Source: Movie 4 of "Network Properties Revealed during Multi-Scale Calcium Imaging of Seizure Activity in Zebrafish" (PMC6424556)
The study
The authors film neuronal calcium in awake zebrafish larvae, 5-6 days old, paralysed with pancuronium and held in agarose. They compare untreated controls with larvae bathed in PTZ (GABA-A antagonist, acute seizure model) or 4-AP (potassium channel blocker, non-seizure hyperexcitability model), at whole-brain and single-neuron scale.

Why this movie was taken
It is the untreated control for the single-neuron recordings in the optic tectum, according to its caption; the file number alone does not confirm this, and matching movies exist for 4-AP and PTZ. Fish are Tg(neurod1:GCaMP6f), nacre background; the calcium sensor (grey, brighter when calcium rises) is expressed in a mosaic of neurons. Single panel, spinning disk confocal, 20× objective, 512 × 512 pixels. The paper measures individual neurons of the stratum periventriculare (SPV) and the cerebellum, where baseline expression is prominent; nothing is labelled in the frames. Recordings were made at 20-30 Hz; the movie plays at 5× speed. No clock or scale bar is visible.

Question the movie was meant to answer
What calcium activity, if any, do individual neurons and the brighter regions show over time, and is any of it shared between cells?

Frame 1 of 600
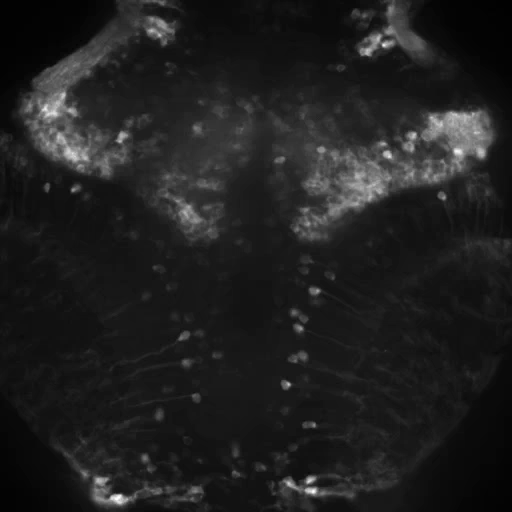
This is the midbrain and hindbrain of an awake zebrafish larva, seen from above. The anatomy suggests that the head points toward the lower edge. The two large, sparsely labelled lobes are probably the tectal hemispheres. Beside the midline, scattered SPV neurons each send a thin process laterally into the neuropil, where tectal neurons are known to receive retinal and other input and contact one another. The dense, bright bands behind them are probably cerebellum, rich in small, packed granule cells. The fibre tracts running back from their lateral ends may be granule-cell axons or sensory afferents.

When a neuron fires, calcium enters through voltage-gated channels and GCaMP6f brightens, then fades over several hundred milliseconds or longer; single spikes may go unseen. GABAergic inhibition and potassium currents normally limit firing and its spread. With neither blocked here, the recording tests how much cells fire spontaneously, and whether together, as the baseline for PTZ and 4-AP.

Cell bodies and processes are clearly resolved, and some somata have dimmer centres, as expected if nuclei hold less sensor. The cerebellum outshines the tectum, but one frame cannot separate resting calcium, sensor expression and cell density from firing. The left-right difference may likewise reflect mosaic labelling or a tilted focal plane. Activity must be judged from changes within each cell.

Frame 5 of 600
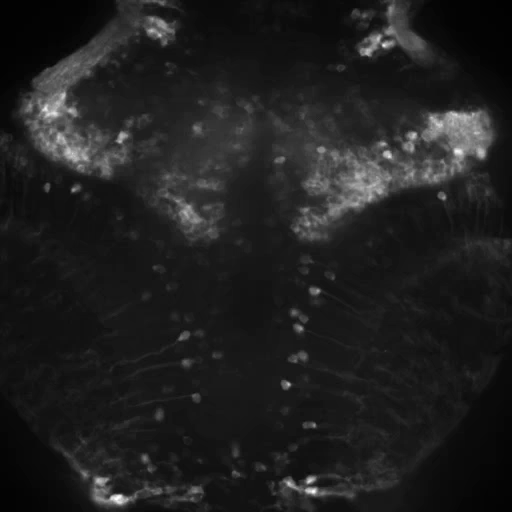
The lateral cerebellum is probably coming down from a small shared calcium rise, while the SPV neurons stay at rest. Granule-type cells in the rostral part of one lateral cluster lose about 4% of their calcium signal, and the smooth patch at the lateral end of the opposite side dims by about 1%. Over four frames this is barely above flicker, so the direction matters more than the size. Each tectal soma and its lateral process keeps its brightness, as do the bright isolated cells along the cerebellar edge, which fits a difference in sensor level or resting calcium for those cells.

If every recorded frame was kept, four steps at 20-30 Hz span only about 0.13-0.2 s, shorter than most GCaMP6f transients take to decay. A burst that ended just before the recording would look like this slow fall. With inhibition and potassium currents intact, sparse firing would be expected in the tectum, but that needs a longer stretch to test, and isolated spikes may not register.

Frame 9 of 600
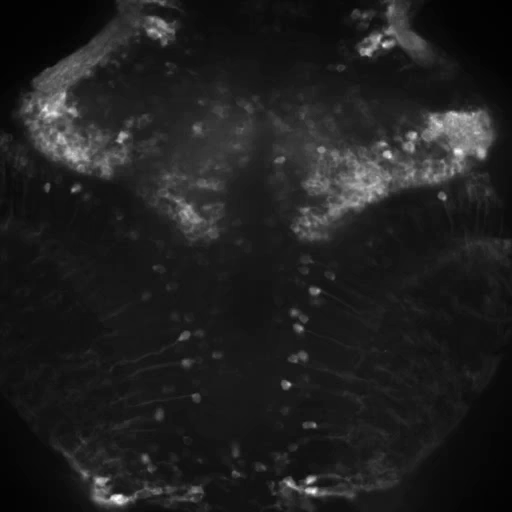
The lateral cerebellum keeps sinking slowly toward rest while the tectum does not change. The cells in the rostral part of one lateral cluster and the smooth patch on the opposite side each lose about another 1%, in the same direction as before, so the two sides seem to share the tail of an earlier rise. One dim cell on the rostral margin near that patch goes the other way, brightening by about 10%, so single cells can still fire on their own. No SPV soma or lateral process brightens or fades beyond flicker.

If every recorded frame was kept, about 0.27-0.4 s has now passed since the start, enough for a strong GCaMP6f transient already under way to have begun fading noticeably. The brightest isolated cells beside the lateral cerebellum hold their level instead, so their brightness probably reflects high sensor expression or resting calcium rather than a burst caught in decay. Sustained firing could also hold calcium at a plateau. Single spikes could still be missed, and so brief a stretch cannot yet show how often tectal neurons fire with inhibition and potassium currents intact.

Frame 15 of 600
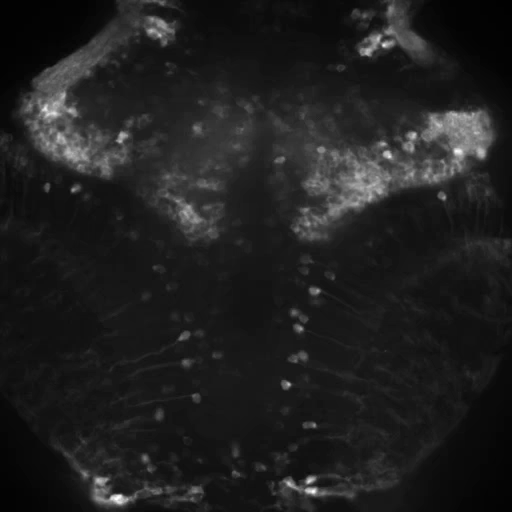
The lateral cerebellum on both sides is now clearly losing calcium together. Granule-type cells in the rostral part of one lateral cluster have dimmed by about 12-14% since the first frame, and the smooth patch at the lateral end of the other side by about 7%, while the bright isolated cells between them hold their level. A paired fall confined to active-looking tissue is better explained by calcium being pumped out after a shared burst than by bleaching or a focus change, which would also dim the steady cells. Common input to both sides is probable, though its source is not visible.

No SPV soma or lateral process shows a rise or decay that outlasts flicker. If every recorded frame was kept, about 0.5-0.7 s has passed, and no new population burst began: GCaMP6f rises quickly after strong firing, and nothing brightened across many cells. That fits circuits whose GABAergic inhibition and potassium currents are intact, but low sensory drive could also keep the tectum quiet. Sparse granule-cell spikes could still be diluted among packed neighbours.

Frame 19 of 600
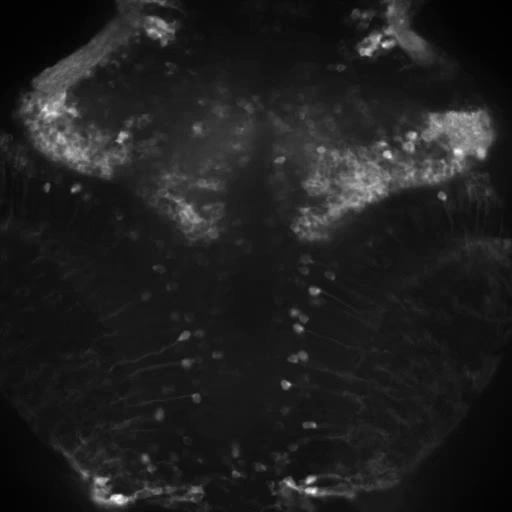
The shared cerebellar decline is close to its lowest point, and the tectum is still at rest. Since the first frame the cells in the rostral part of one lateral cluster have dimmed by roughly 15% and the smooth patch on the opposite side by roughly 8%, so the two sides have relaxed together after what was probably a common burst just before the recording. A small spot beside one fibre tract brightens by about 15% over the same few frames, so firing in the hindbrain is not locked to the falling cerebellum. No SPV soma or process brightens.

If every recorded frame was kept, about 0.6-0.9 s has now passed. A single strong GCaMP6f transient would largely have decayed in that time, as these cerebellar cells have, whereas the bright, separate cells along the edge have not moved. That more firmly suggests high sensor expression or raised resting calcium in the edge cells, although regular tonic firing could hold a plateau. Under a second is too short to say how often individual neurons fire in an untreated brain.

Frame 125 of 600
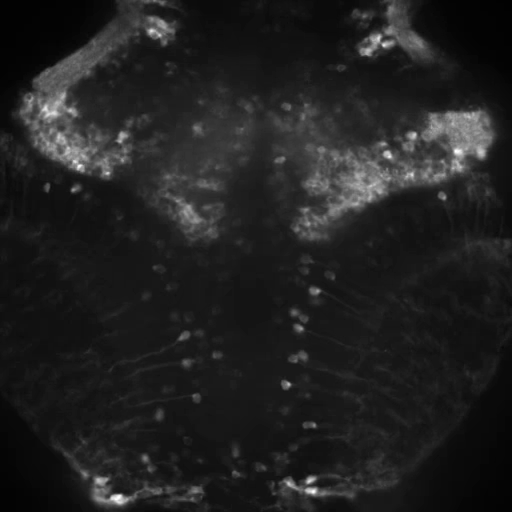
The cerebellum has entered a strong, rhythmic and bilateral active phase, and single SPV neurons have fired too. Since the last view the lateral cerebellum has brightened five times, about every 20 frames (0.7-1 s if every frame was kept), near frames 29, 50, 71, 88 and 111. The cells of one lateral cluster and the lateral margin and smooth patch of the other side rise within a few frames of each other, so the two sides probably share an input. The waves grow until, near frame 88, many cells gain tens of percent.

Single cells differ on top of this. A cell on the rostral margin roughly doubles its signal, rising over about 6 frames to a peak near 111 and fading more slowly, as expected for GCaMP6f after a burst of spikes. A ring-shaped cell at the lateral edge peaks near frame 95 at over twice its resting signal; its dark centre fits sensor kept out of the nucleus. A small hindbrain cell near the midline climbs smoothly and stays more than doubled for over 50 frames, suggesting sustained firing.

One SPV soma brightened by half near frames 25-36, with a weaker neighbour, and rose again slightly near 110. Most other SPV cells and the bright edge cells stay within about 5-7%, so a focus change is unlikely.

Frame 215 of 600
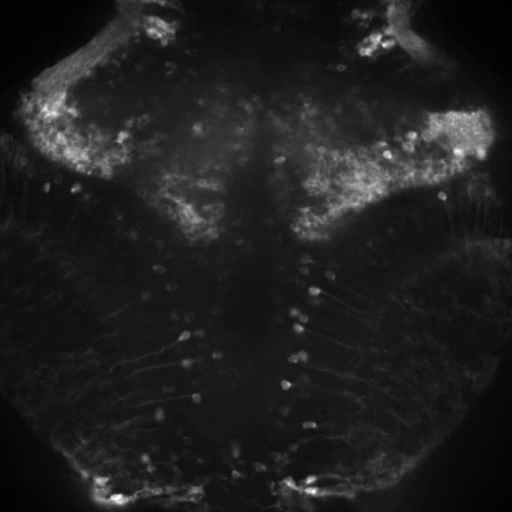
The strong cerebellar phase has subsided into a smaller shared rhythm, and the tectal neuropil is now firing. In the rostral tectum of one lobe a sharply bounded patch has just begun an abrupt calcium rise, up about 80% in this frame. The lateral margin of the other lobe produced a smaller transient, about 40%, near frame 193. Both are confined to neuropil with no matching rise in the labelled SPV somata, so they probably report local input or unlabelled cells' processes.

The lateral cerebellum on both sides still brightens together five times, near frames 137, 154, 167, 181 and 202, by about 7-20% in the most responsive cells and 3-9% in the smooth patch. The marginal cell fades but fires again near frame 178, by about half, and the ring-shaped cell has a smaller second rise. The midline hindbrain cell declines slowly and smoothly from roughly double to near rest, as if sustained firing wound down. A separate hindbrain cell fires alone near frame 194, also by nearly half.

The bright isolated edge cells change by only a few percent, so bleaching or focus cannot explain such selective fading. If every frame was kept, this took about 3-4.5 s, and activity remained local or tied to the cerebellar rhythm rather than spreading.

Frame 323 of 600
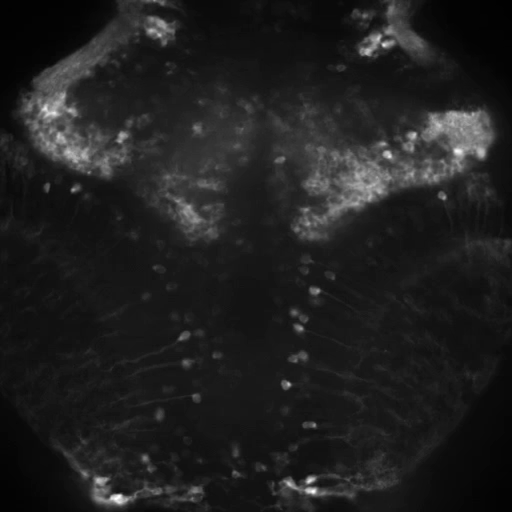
The tectum has produced two strong local neuropil events, and the cerebellar rhythm continues at low amplitude. The rostral tectal patch that was just rising peaked near frame 216 at more than double its resting signal and fell to a third of the rise within about 9 frames. An adjoining patch, nearer the midline along the rostral tectal margin, then rose within 3-4 frames to a peak near 287, up about 80%, and decayed over about 14 frames. If every frame was kept, these decays of 0.3-0.7 s fit GCaMP6f after brief bursts. Most labelled SPV somata in that lobe stay within a few percent, so the patches probably report afferent terminals or processes of unlabelled neurons rather than a lobe-wide discharge. Retinal or other input is possible, but the movie shows no stimulus.

The lateral cerebellum of both sides brightens six more times, at about 20-frame intervals and by roughly 5-20%. The cells that flared earlier join only weakly. A small hindbrain cell rises by about 20% near the end of this stretch and is still raised, and the midline patch beside the formerly active hindbrain cell finishes a slow decline. The bright edge cells hold within a few percent, favouring sensor expression or resting calcium over a burst, though tonic firing remains possible.

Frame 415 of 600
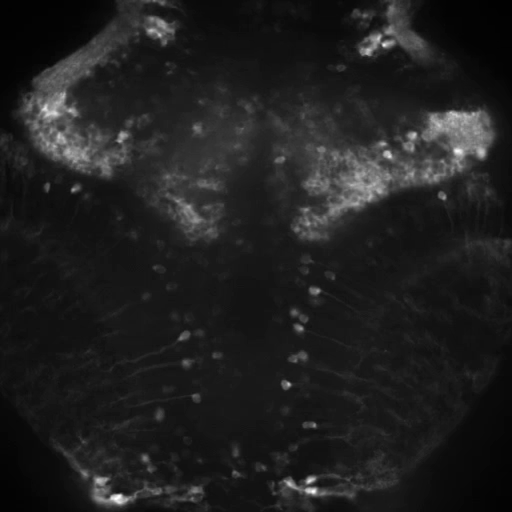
The lateral cerebellum keeps its shared rhythm while the tectum is nearly quiet. Both sides brighten together five more times, near frames 334, 355, 377, 396 and 415, by about 3-16% in the most responsive cells and 4-7% in the smooth patch. So the quiet look of any single frame hides repeated small bursts. Their steady spacing and the match between sides suggest a common drive, although its source is not visible.

One earlier participant fires again: the ring-shaped cell at the lateral edge of the cluster rises by about two thirds near frame 384 and decays within the interval, whereas the cell on the rostral margin stays almost flat. The same rhythm therefore recruits different cells at different times. In the tectum, one dim soma at the caudal end of the SPV brightens by about 20% near frames 375-384, and faint processes at the rostral margin of the same lobe by a similar amount near frame 400. Most SPV somata and their processes stay within a few percent.

Roughly 14-21 s into the recording, if every frame was kept, the isolated edge cells are still bright and level, which favours high sensor expression or resting calcium over one burst, with tonic firing possible. No population discharge has appeared.

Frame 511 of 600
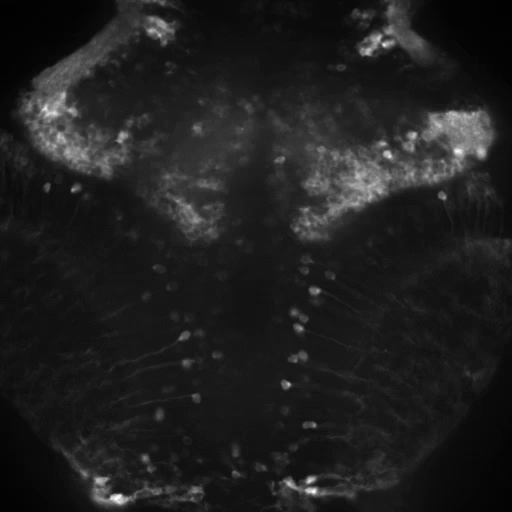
The tectum has fired again, this time in lateral neuropil, and the cerebellar rhythm goes on. A patch of lateral tectal neuropil rose within about 4 frames to a peak near 477, more than doubling its signal, and then fell quickly; it is still raised by about a third. An SPV soma near the caudal end of the same lobe began to brighten within a few frames, reached about a third above rest near frame 487 and is still partly raised. The near-coincidence suggests common input or a connection, but one pairing cannot show it. A separate spot at the lobe's rostrolateral edge had risen by half near frame 455, and a hindbrain cell by about 55% near frame 445. These are separate, local events.

The dense, smooth patch beside the bright edge cells shows no cell outlines and is probably neuropil packed with granule-cell axons. It would pool calcium from many fibres, and it brightens five times here, by 4-10%, about every 20 frames. Cells of the lateral cluster on the other side brighten near the first four of these times. Small shared volleys therefore continue on both sides.

If every frame was kept, this took 3-5 s. Most other SPV somata stay level, and no burst spreads across cells or lobes.

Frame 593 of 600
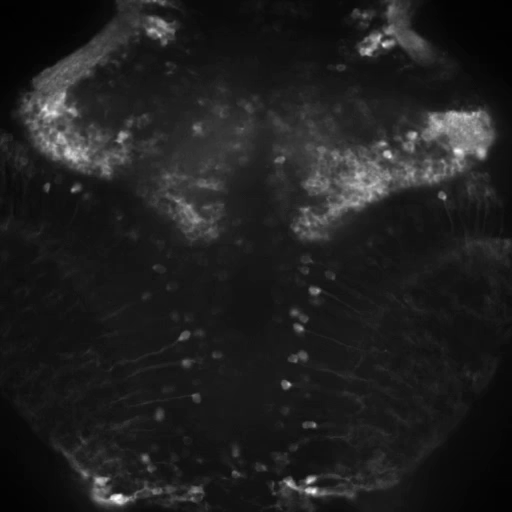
The tectum settles while the lateral cerebellar rhythm weakens and then recovers. The lateral tectal patch that had been firing falls back to rest, and the SPV soma that brightened with it drops further. No other strong tectal event appears. In the cerebellum the shared brightening was very weak near frames 525-532 and then returned, near frames 550-556, 570-573 and 593, reaching about 19% in the cells of one lateral cluster and 9% in the smooth patch of the other side. This final frame sits on one of those rises, so the cerebellum is not at rest. The rise and fall of the rhythm suggests that its drive, or the number of cells it recruits, varies from second to second.

The bright isolated edge cells stay within a few percent, as expected for high sensor level or resting calcium.

If every frame was kept, the recording has now lasted about 20-30 s. Firing stayed in single cells, small neuropil patches and the bilateral cerebellar rhythm, with no discharge engulfing the tectum, as expected with inhibition and potassium currents intact. In other work larval tectal neurons fire spontaneously in assemblies (PMC8075578), so the mostly quiet SPV may partly reflect sparse labelling. Only comparison with PTZ and 4-AP can show what those restraints contribute.

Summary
In this untreated larva, with GABAergic inhibition and potassium currents intact, the tectum fires in brief local events and the lateral cerebellum brightens rhythmically on both sides. Firing opens voltage-gated calcium channels, GCaMP6f brightens abruptly, and pumps and exchangers then clear calcium more slowly. Times assume every frame was kept at 20-30 Hz (20-30 s in total).

The opening frames catch the tail of a shared cerebellar rise. About 29 further waves follow, on average every 19-20 frames (0.6-1 s). They are largest near frames 50-120, when marginal and ring-shaped cells of one lateral cluster double their signal or more, the opposite side's margin gains over half, and a midline hindbrain cell stays raised for seconds. From about frame 130 the waves are mostly 3-20%. In one tectal lobe, neuropil patches flare near frames 216, 287 and 477 by 80-160%; the other lobe shows a weaker event near 193. At least four of about 48 midline somata in the tectum brighten by 20-50%.

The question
Largely answered. Most SPV somata stay within about 5%, but a few fire, and tectal neuropil fires in discrete patches. The cerebellum shows both individual and shared activity: from frame 130 on, the rhythm in one lateral cluster matches the opposite smooth patch to within about one frame (correlation 0.9). Individual cells join at different times, so this is not one uniform discharge. The bright isolated edge cells barely change. Mean brightness of the whole field never rises more than 5%, whereas in the matching PTZ movie it more than doubles, so no spreading discharge occurs here. Weak changes in the dim tectum may be lost to video compression, which refreshes the image at frames 250 and 500.

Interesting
1. The bilateral cerebellar rhythm persists for the whole recording. The waves rise sharply and decay slowly, at irregular intervals of mostly 13-26 frames, and local movement in time with them is under 0.05 pixel, so calcium bursts explain them better than heartbeat motion, although motion in depth is not excluded. Paralysis removes movement feedback (PMC3674334), so a central command is likely, perhaps for swimming or gill ventilation. Spontaneous swim bouts in embedded larvae come at unpredictable intervals (PMC8966775), a weaker match. The fibre tracts behind carry a faint version nearly half a cycle out of step, so they do not simply relay the same burst. The rhythm is certain, its cause a guess. Motor-nerve and heartbeat recordings would test it.

2. Near frames 50-120 many cells on both sides fire strongly while one midline hindbrain cell holds a long plateau. Over frames 68-116, a cell at the caudal edge of the medial cerebellum loses about a fifth of its signal. Neighbouring edge cells stay level, so a depth shift is unlikely. A brief arousal or motor state could excite some cells and inhibit others. The opposite changes are clear, the state is a guess. Repeated episodes recorded with motor output would test it.

3. The tectal flares fill small, sharply bounded neuropil patches, mostly without labelled somata. Near frame 477 one SPV soma in the same lobe rises just after the neuropil. Retinal or other afferents, or unlabelled tectal cells, could drive them. The events are certain, their source is not. Separate sensors in afferents and tectal cells, in darkness and light, would tell.

